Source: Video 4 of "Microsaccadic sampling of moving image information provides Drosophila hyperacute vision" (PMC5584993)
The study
The authors combine intracellular recordings, high-speed microscopy, modelling and flight-simulator behaviour to ask how R1-R6 photoreceptors of the fruit fly compound eye sample light in time and space.

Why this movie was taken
It examines structures at different depths of an ommatidium in the living fly's eye around a light flash. The fly was shifted in z by piezo steps under the microscope to change the focal plane. Imaging used far-red light (>720 nm), nearly invisible to the fly; the stimulus was a blue-green flash (470 + 535 nm peaks). No fluorescent marker is described; genotype is not stated for this movie. Left, greyscale images, top to bottom: ommatidium lens, cone cell aperture, R1-R7 rhabdomere tips (the light-sensitive parts of the photoreceptors). Right, position measured by image cross-correlation, in µm: black total, blue horizontal, red vertical; grey bar, 10 ms flash starting at 0. Time axis -50 to 200 ms; filmed at 500 frames/s, playback slowed. No image scale bar.

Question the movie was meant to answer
Does the position of structures at each depth change after a flash, and how do the three depths compare?

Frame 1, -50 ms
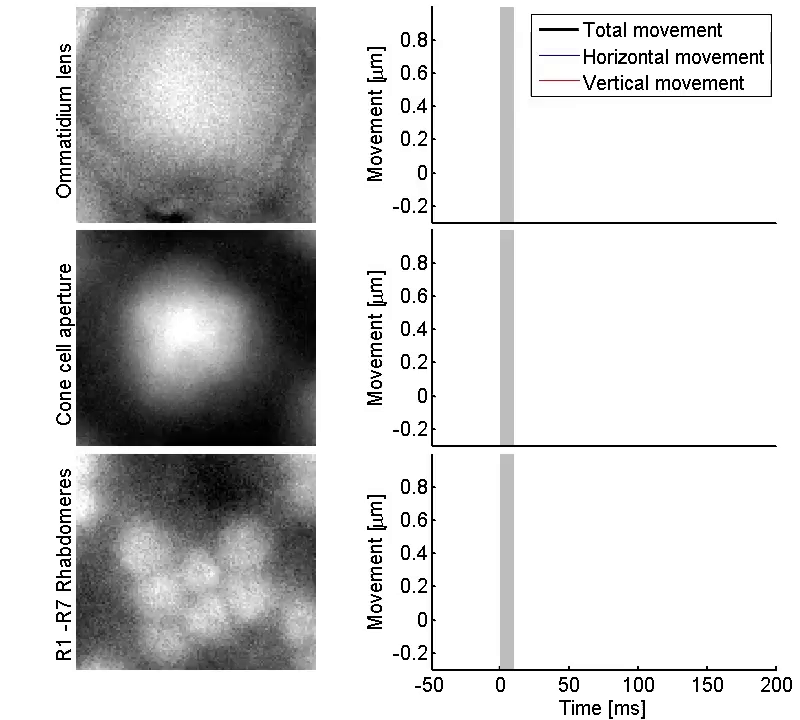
The unit on view is one ommatidium of a living fly's eye, examined at three depths along its optical axis. The corneal lens gathers light, and the cone cells beneath it, flanked by pigment cells, form an aperture that passes the light to the photoreceptors. Each photoreceptor's rhabdomere is a rod of tightly packed microvilli that guides light and absorbs it. At the tip level seven rhabdomeres stand apart in the usual trapezoid: six larger ones from R1-R6 surround the smaller central R7, and R8 lies deeper, below R7. Because each tip sits at a different place behind the lens, it views a different direction, so moving a tip would shift what that cell sees.

From other work, light-activated rhodopsin drives Gq and phospholipase C, which cleaves PIP2 in the microvillar membrane; TRP and TRPL channels open and the microvilli contract. The flash tests whether such activity displaces structures, and whether lens and aperture move with the rhabdomeres.

The flash is still 50 ms away and no displacement has been plotted. The photoreceptors are probably near their dark state, since far-red barely excites their rhodopsins. This frame provides the resting positions: a broad lens, a single bright aperture and well-separated tips.

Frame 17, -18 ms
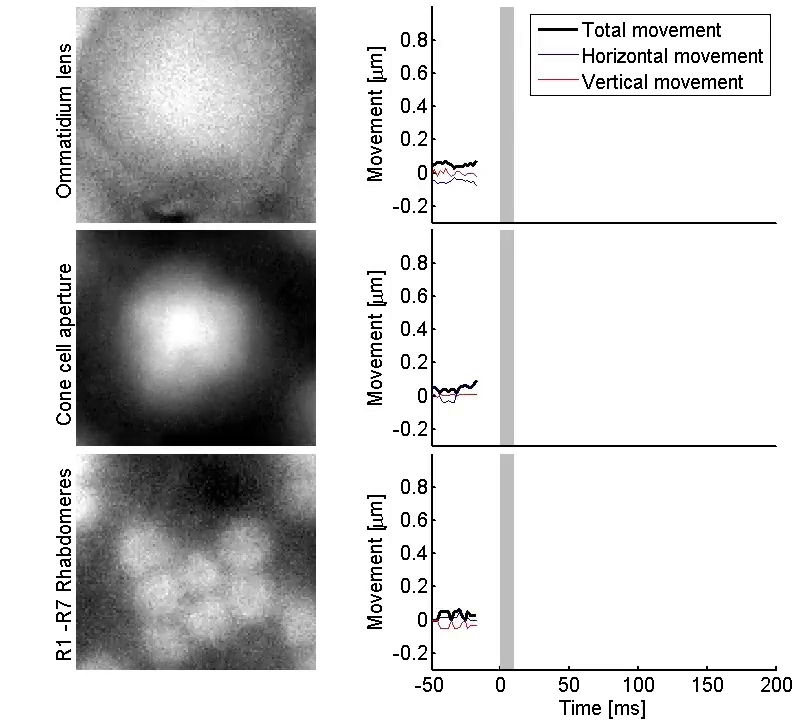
The ommatidium stays mechanically at rest before the flash. The lens, cone cell aperture and R1-R7 tips all keep their places, and total movement stays below about 0.1 µm at every depth. The rhabdomere tips flicker by about 0.05 µm and keep returning toward zero, with no sustained displacement and no visible change in their trapezoid. These small, step-like jumps probably reflect the resolution of the cross-correlation, and total movement cannot go negative, so noise alone holds it above zero. The aperture creeps up to nearly 0.1 µm by -18 ms. With no stimulus yet, this is probably noise or slight drift of the fly, and it limits how small a later shift could be trusted there.

This quiet baseline fits photoreceptors little driven by the far-red light, and shows no large muscle-driven jerk of the eye. A light response would have to rise clearly above this level.

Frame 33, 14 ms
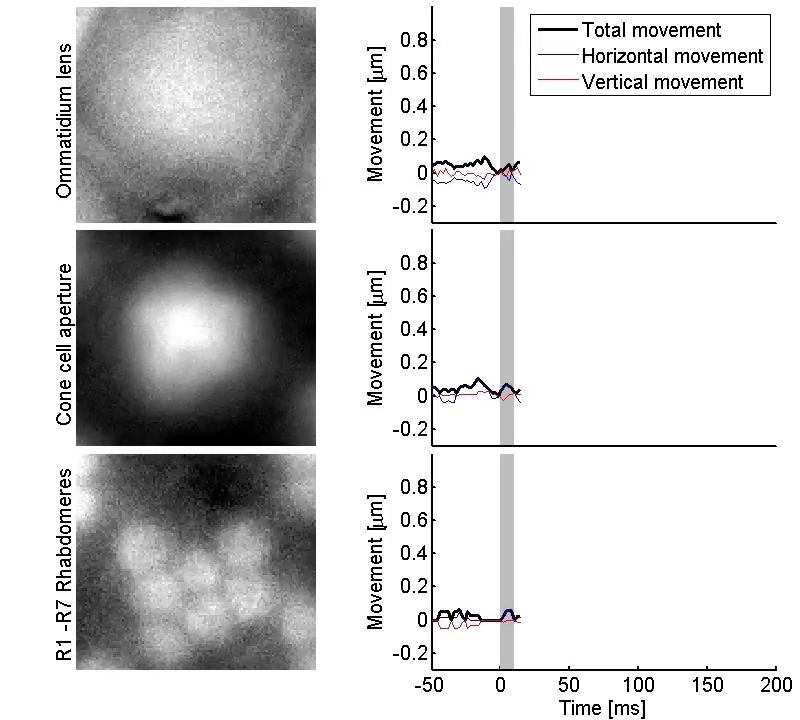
The photoreceptors have now absorbed the whole 10 ms flash, but 4 ms after it ended the ommatidium has not visibly moved. Photons isomerise rhodopsin almost at once, whereas the Gq and phospholipase C steps take milliseconds. PIP2 cleavage and channel opening are therefore probably under way inside the microvilli, without yet having shifted the rhabdomeres measurably.

The R1-R7 tips rise by about 0.05 µm during the flash but are back near 0.02 µm by 14 ms, still in the same trapezoid. That blip is no larger than their pre-flash flicker, and the aperture shows a similar one, so it cannot be taken as the start of a contraction. The lens also stays within its baseline range.

The aperture's earlier creep peaked near 0.1 µm and reversed before the flash, which argues against steady drift. All three depths read near zero at flash onset, probably because positions are referenced to that moment.

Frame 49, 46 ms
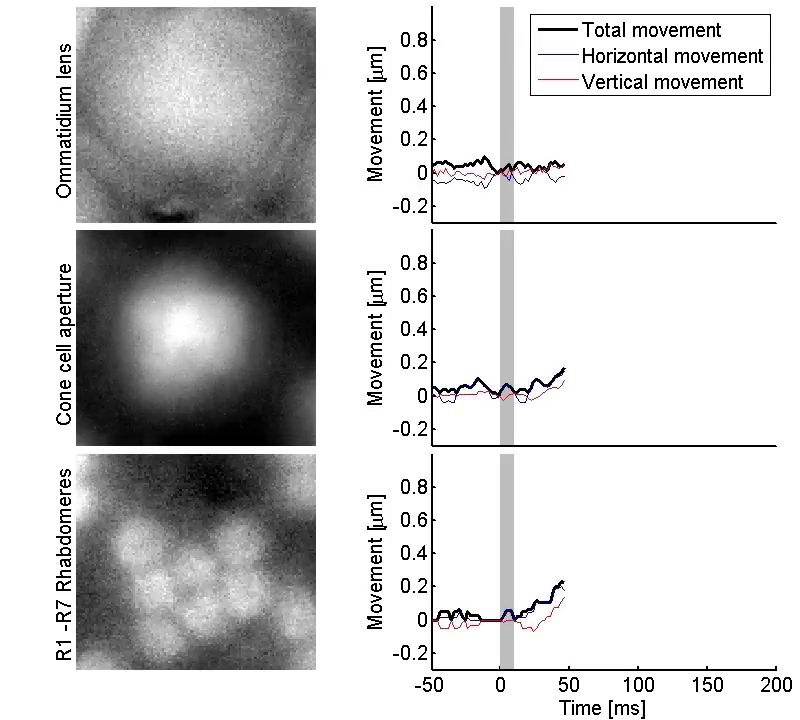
The photoreceptors have begun to move: the R1-R7 tips shift sideways together while the lens above them stays still. Their movement climbs out of the pre-flash flicker between about 20 and 30 ms, pauses near 0.11 µm, then steps up to about 0.23 µm by 46 ms. The horizontal component leads; the vertical first dips, then reverses and rises to about 0.13 µm. The trapezoid keeps its shape, so the tips move largely as a group.

The delay fits the cascade proposed earlier, with PIP2 cleavage probably shrinking the microvilli and pulling on the rhabdomeres. The cone cell aperture follows with a smaller shift, clearly above baseline only after about 40 ms and reaching 0.16 µm, perhaps dragged by its junctions with the photoreceptors.

The lens remains below 0.1 µm, which argues against whole-head motion. Muscles that move the retina beneath the lens are not excluded by this alone.

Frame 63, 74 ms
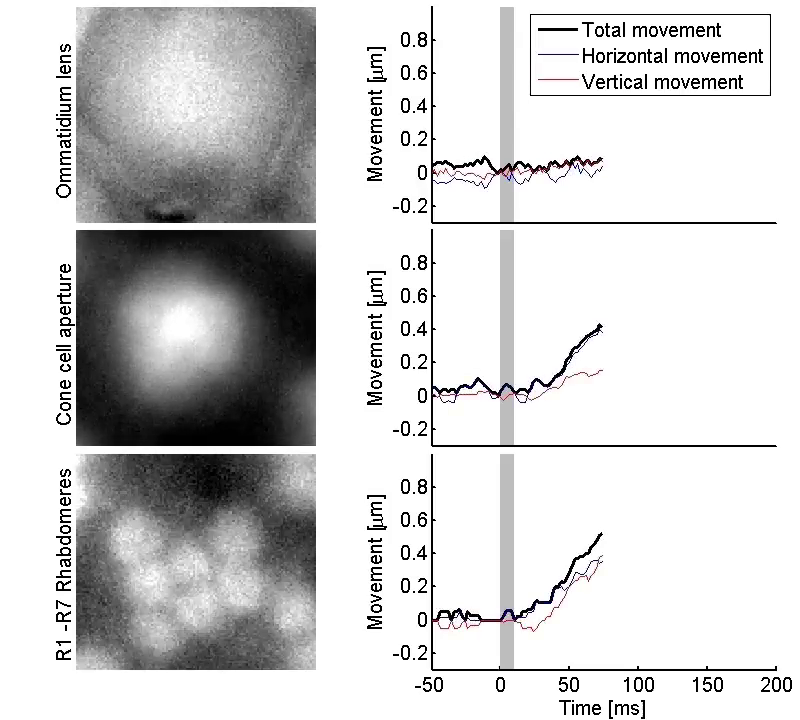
The photoreceptors are still being displaced more than 60 ms after the flash ended. Their rhabdomere tips go from about 0.23 to 0.5 µm, slowing near 0.38 µm around 60 ms before climbing again. The trapezoid stays intact, and tips of neighbouring ommatidia at the edges of the view shift the same way. Either each ommatidium responds to its own share of the flash, or a force spreads through the retina; shared motion alone cannot tell which. Phototransduction probably started the contraction, with viscous drag and elastic tissue spreading its effect over tens of milliseconds.

The tips have also brightened by about 6% against their surround, while the lens and aperture show no lasting brightening. The rhabdomeres are probably moving along the optical axis too; in other recordings, microsaccades combine axial and sideways motion (PMC8894348).

The cone cell aperture now moves nearly as far, about 0.4 µm, although its rise is slowing. Its horizontal shift roughly matches that of the tips; the tips' extra travel is mainly vertical. Mechanical coupling fits this, but not as one rigid block.

The lens stays below 0.1 µm, so the receptors are moving beneath nearly fixed optics, and their viewing directions must be shifting. Retinal muscle remains possible.

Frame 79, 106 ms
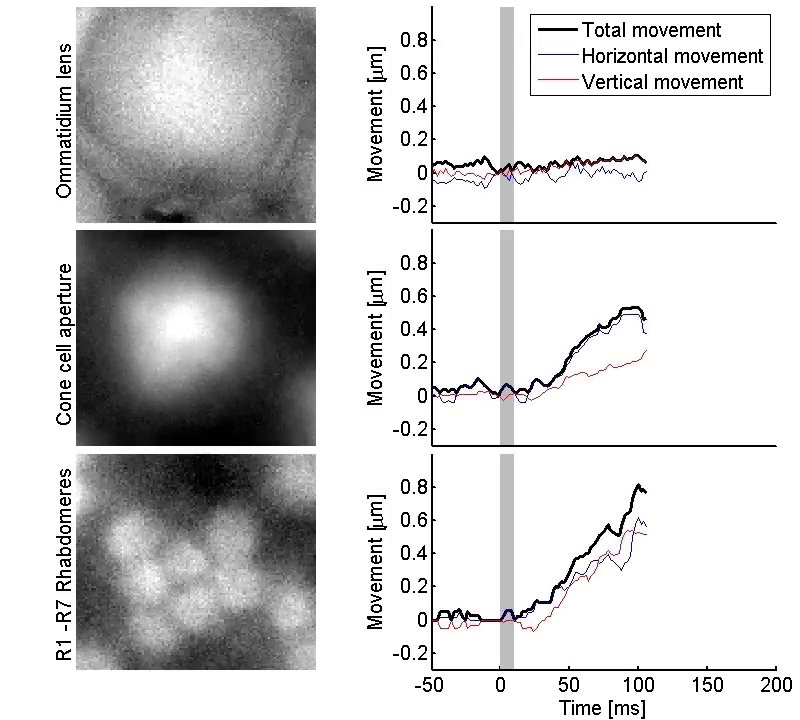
The contraction is still displacing the photoreceptors and may be nearing its limit: the R1-R7 tips reach about 0.8 µm near 100 ms, then level off at about 0.77 µm. From other work, R1-R6 tips are roughly 1.5-2 µm wide, so this is a large fraction of a tip's width and should substantially shift what each receptor views.

The path is uneven. The tips slip back from about 0.57 to 0.51 µm between 80 and 86 ms, then shift quickly, first vertically and then horizontally. This could reflect uneven tension in the tissue or steps in the tracking. The trapezoid holds its shape.

The cone cell aperture levels off near 0.53 µm and slips to 0.46 µm, its horizontal shift falling while the vertical still grows. Elastic recoil may be starting there, but the drop is brief. The tips now exceed it along both axes, so their extra travel is no longer mainly vertical. The lens stays within about 0.1 µm, so displacement still grows with depth, as expected if the pull originates among the photoreceptors.

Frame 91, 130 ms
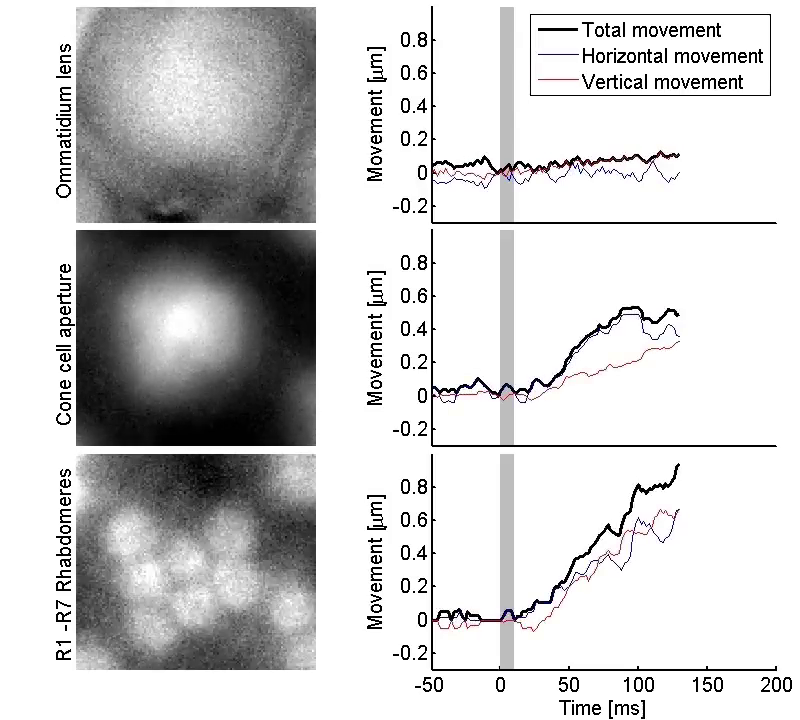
The photoreceptors' displacement is still growing slowly, but only its vertical part shows a steady pull. The R1-R7 tips hold near 0.8 µm until about 124 ms, then step to about 0.93 µm. Over this interval the vertical shift rises from about 0.53 to 0.66 µm, whereas the horizontal shift slips from about 0.6 to 0.46 µm and swings back to 0.66 µm. The step in total movement is therefore mostly this horizontal return rather than a fresh contraction. The trapezoid stays intact, so the tips still travel as a group.

In isolated photoreceptors, contraction begins before the light-induced current and requires phospholipase C (PMC8945425). The displacement seen here builds over about 100 ms, probably because each contracting cell must drag and stretch the surrounding tissue, and not because the cellular contraction starts late.

The cone cell aperture stays between about 0.44 and 0.52 µm, so its earlier dip was not sustained recoil. The tips now move nearly twice as far, suggesting loose coupling. The lens has crept vertically to only about 0.11 µm, perhaps slow drift or a weak pull from below. Slow muscle action remains possible.

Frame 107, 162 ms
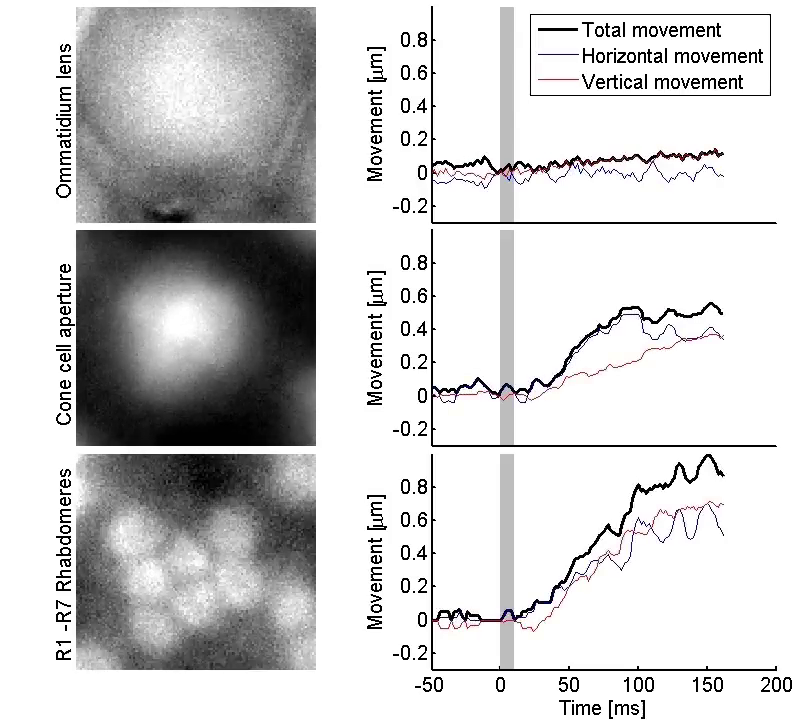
The photoreceptors' displacement is now levelling off, with a sideways swing on top of it. The R1-R7 tips fall from about 0.93 to 0.83 µm near 140 ms, peak at about 0.99 µm near 150 ms and return to about 0.87 µm. Nearly all of this swing is horizontal, between about 0.48 and 0.70 µm, while the vertical shift flattens near 0.7 µm.

The steady vertical component suggests that contraction and elastic resistance are nearly balanced, probably with PIP2 not yet restored. The swings are several times the pre-flash flicker and recur every 20-30 ms. The tips themselves move in the images, so the swings are not merely steps in the plotted trace. The almost stationary lens also wobbles horizontally at a similar pace, more weakly, and did so before the flash. Vibration of the whole preparation may therefore contribute, while muscle activity or elastic rebound could enlarge the swing at the tips.

The cone cell aperture stays near 0.5 µm, with a smaller bump around 152 ms. The lens remains near 0.12 µm, so the depth gradient persists and neither lower level shows sustained recovery.

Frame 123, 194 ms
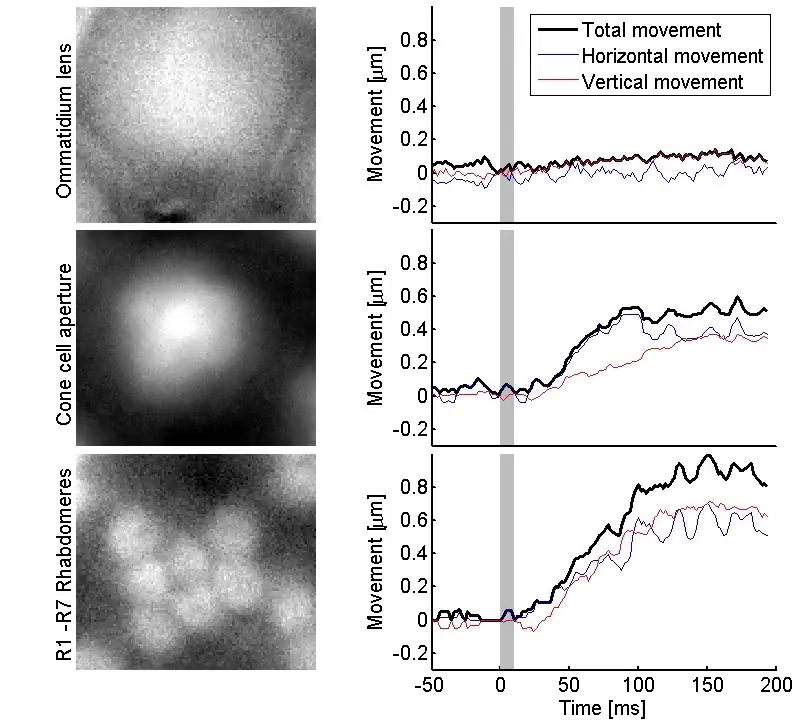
The photoreceptors remain displaced, and their latest drop is mostly another sideways swing. The R1-R7 tips rebound to about 0.95 µm near 170 ms, dip, recover to about 0.94 µm, then fall to 0.81 µm by 194 ms. Most of that fall is horizontal and lies within the earlier swings. The vertical shift, which had been steady, slips by less than a tenth, from about 0.70 to 0.62 µm. Slight elastic recoil is possible, but the change is too small and the record too short to call it relaxation.

The cone cell aperture spikes to 0.6 µm near 172 ms and settles back at about 0.5 µm, with no sustained recovery. The lens reads between about 0.07 and 0.14 µm. That spread is within its jitter, so it shows neither a clear return nor further drift.

The flash has therefore left the tips shifted most, the aperture about 60% as far and the lens hardly at all. This depth gradient fits a pull from the photoreceptors, but excluding retinal muscle would need further tests, such as flies lacking phospholipase C.

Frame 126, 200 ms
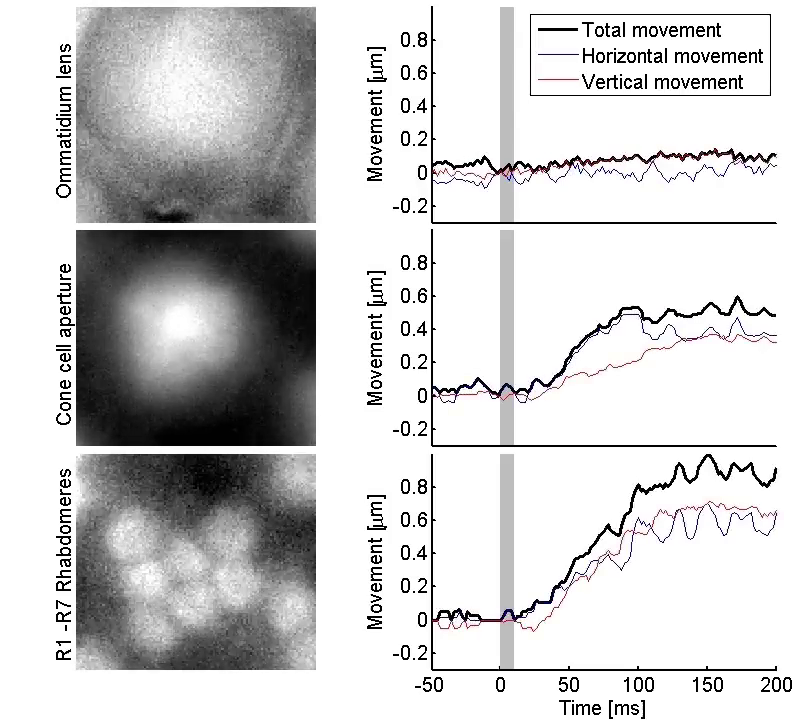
The photoreceptors end the record still displaced, with no sustained relaxation. The R1-R7 tips climb back from 0.81 to about 0.91 µm in the last 6 ms, mostly through a horizontal rebound from about 0.51 to 0.64 µm. The vertical shift also recovers slightly, to about 0.65 µm, leaving only a weak hint of decline from its 0.7 µm plateau.

The cone cell aperture stays near 0.48 µm, just over half as far as the tips. The lens ends near 0.1 µm; this residue is mainly vertical, and it slightly exceeds the lens's vertical jitter before the flash. The tips have held most of their displacement for about 100 ms, so recovery must be much slower than the rise. Slow PIP2 resynthesis and viscous tissue probably both contribute; after strong depletion in intact flies, PIP2 returns with a half-time of about 40 s (PMC4712823). Meanwhile R1-R6 probably keep sampling shifted directions through an almost stationary lens. The trace does not show what drives the swings, or exclude muscle.

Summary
In each ommatidium, a corneal lens focuses light through the cone cell aperture onto rhabdomere tips, whose positions set where each photoreceptor looks. Before the flash, all three depths stayed within about 0.1 µm of rest, and nothing had clearly moved by 14 ms, just after the flash. The R1-R7 tips began shifting between about 20 and 30 ms, reached about 0.5 µm at 74 ms and 0.8 µm near 100 ms, then peaked near 0.99 µm at 150 ms with sideways swings. They ended at about 0.91 µm. The tips also brightened by about 10% against their surround as they moved, probably through an axial component. The aperture moved clearly after about 40 ms, reached 0.53 µm near 100 ms and stayed near 0.5 µm. The lens stayed below about 0.15 µm.

From other work, phospholipase C cleaves PIP2 and the photoreceptors contract; mutants lacking this enzyme do not (PMC8945425). That probably pulls the receptors and drags the aperture, perhaps through the matrix caps that tie rhabdomere tips to cone cells (PMC12167501), while tissue viscosity and elasticity slow the motion. The movie shows the displacement, not its molecular cause. Recovery was not captured; another recording in the same study shows tips only partly returning within a second of a flash.

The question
Yes: after the flash the rhabdomere tips and the cone cell aperture change position, and the lens hardly does. The movie answers this clearly for one ommatidium. The 14 ms frame shows all depths near rest; 106, 162 and 200 ms show the tips shifted about 0.8-0.9 µm, the aperture just over half as far, and the lens about 0.1 µm, mostly a slight vertical shift. The receptors therefore move beneath nearly fixed optics. The answer is only partial on cause. Retinal muscles can also move the whole retina under still lenses (PMC10103069), although in head-fixed flies muscle drifts are 10-100 times slower than flash-evoked movements (PMC8894348). It is also partial on generality, because there are no repeats, unflashed controls or full recovery.

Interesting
1. The tips swing horizontally late on, with peaks near 130, 150 and 170-180 ms, and the aperture has bumps near 122, 152 and 172 ms. The lens wobbles more weakly at a similar pace, and horizontal wobble is present before the flash, so vibration of the preparation may contribute. The swing at the tips is about three times larger after the flash, which could be muscle activity or tissue rebound. Confidence in a biological origin is low. Test with unflashed controls, other frame rates and silenced muscles.

2. The aperture and tips follow different paths: the aperture's horizontal shift plateaus near 90-100 ms while its vertical shift climbs until about 150 ms. Coupling may be compliant and direction-dependent. Confidence is moderate, since the depths may come from separate flashes. Test by imaging both planes simultaneously, and in flies with altered cone cell attachments.

3. The tips keep their trapezoid to within about 0.1 µm, and neighbouring tips shift the same way. Each ommatidium may contract alike, forces may spread between them, or muscle may move the retina as a sheet. Confidence is high for the trapezoid and the shared direction, low for spreading. Test by stimulating one ommatidium while tracking its neighbours, with and without phospholipase C.

4. The tips brighten with the same slow rise as their displacement, while the dark surround, lens and aperture do not. Axial movement toward the focal plane or a change in light guidance could cause this. Confidence is high for the brightening and low for its cause. Test by repeating the flash at several focal depths around the tips.

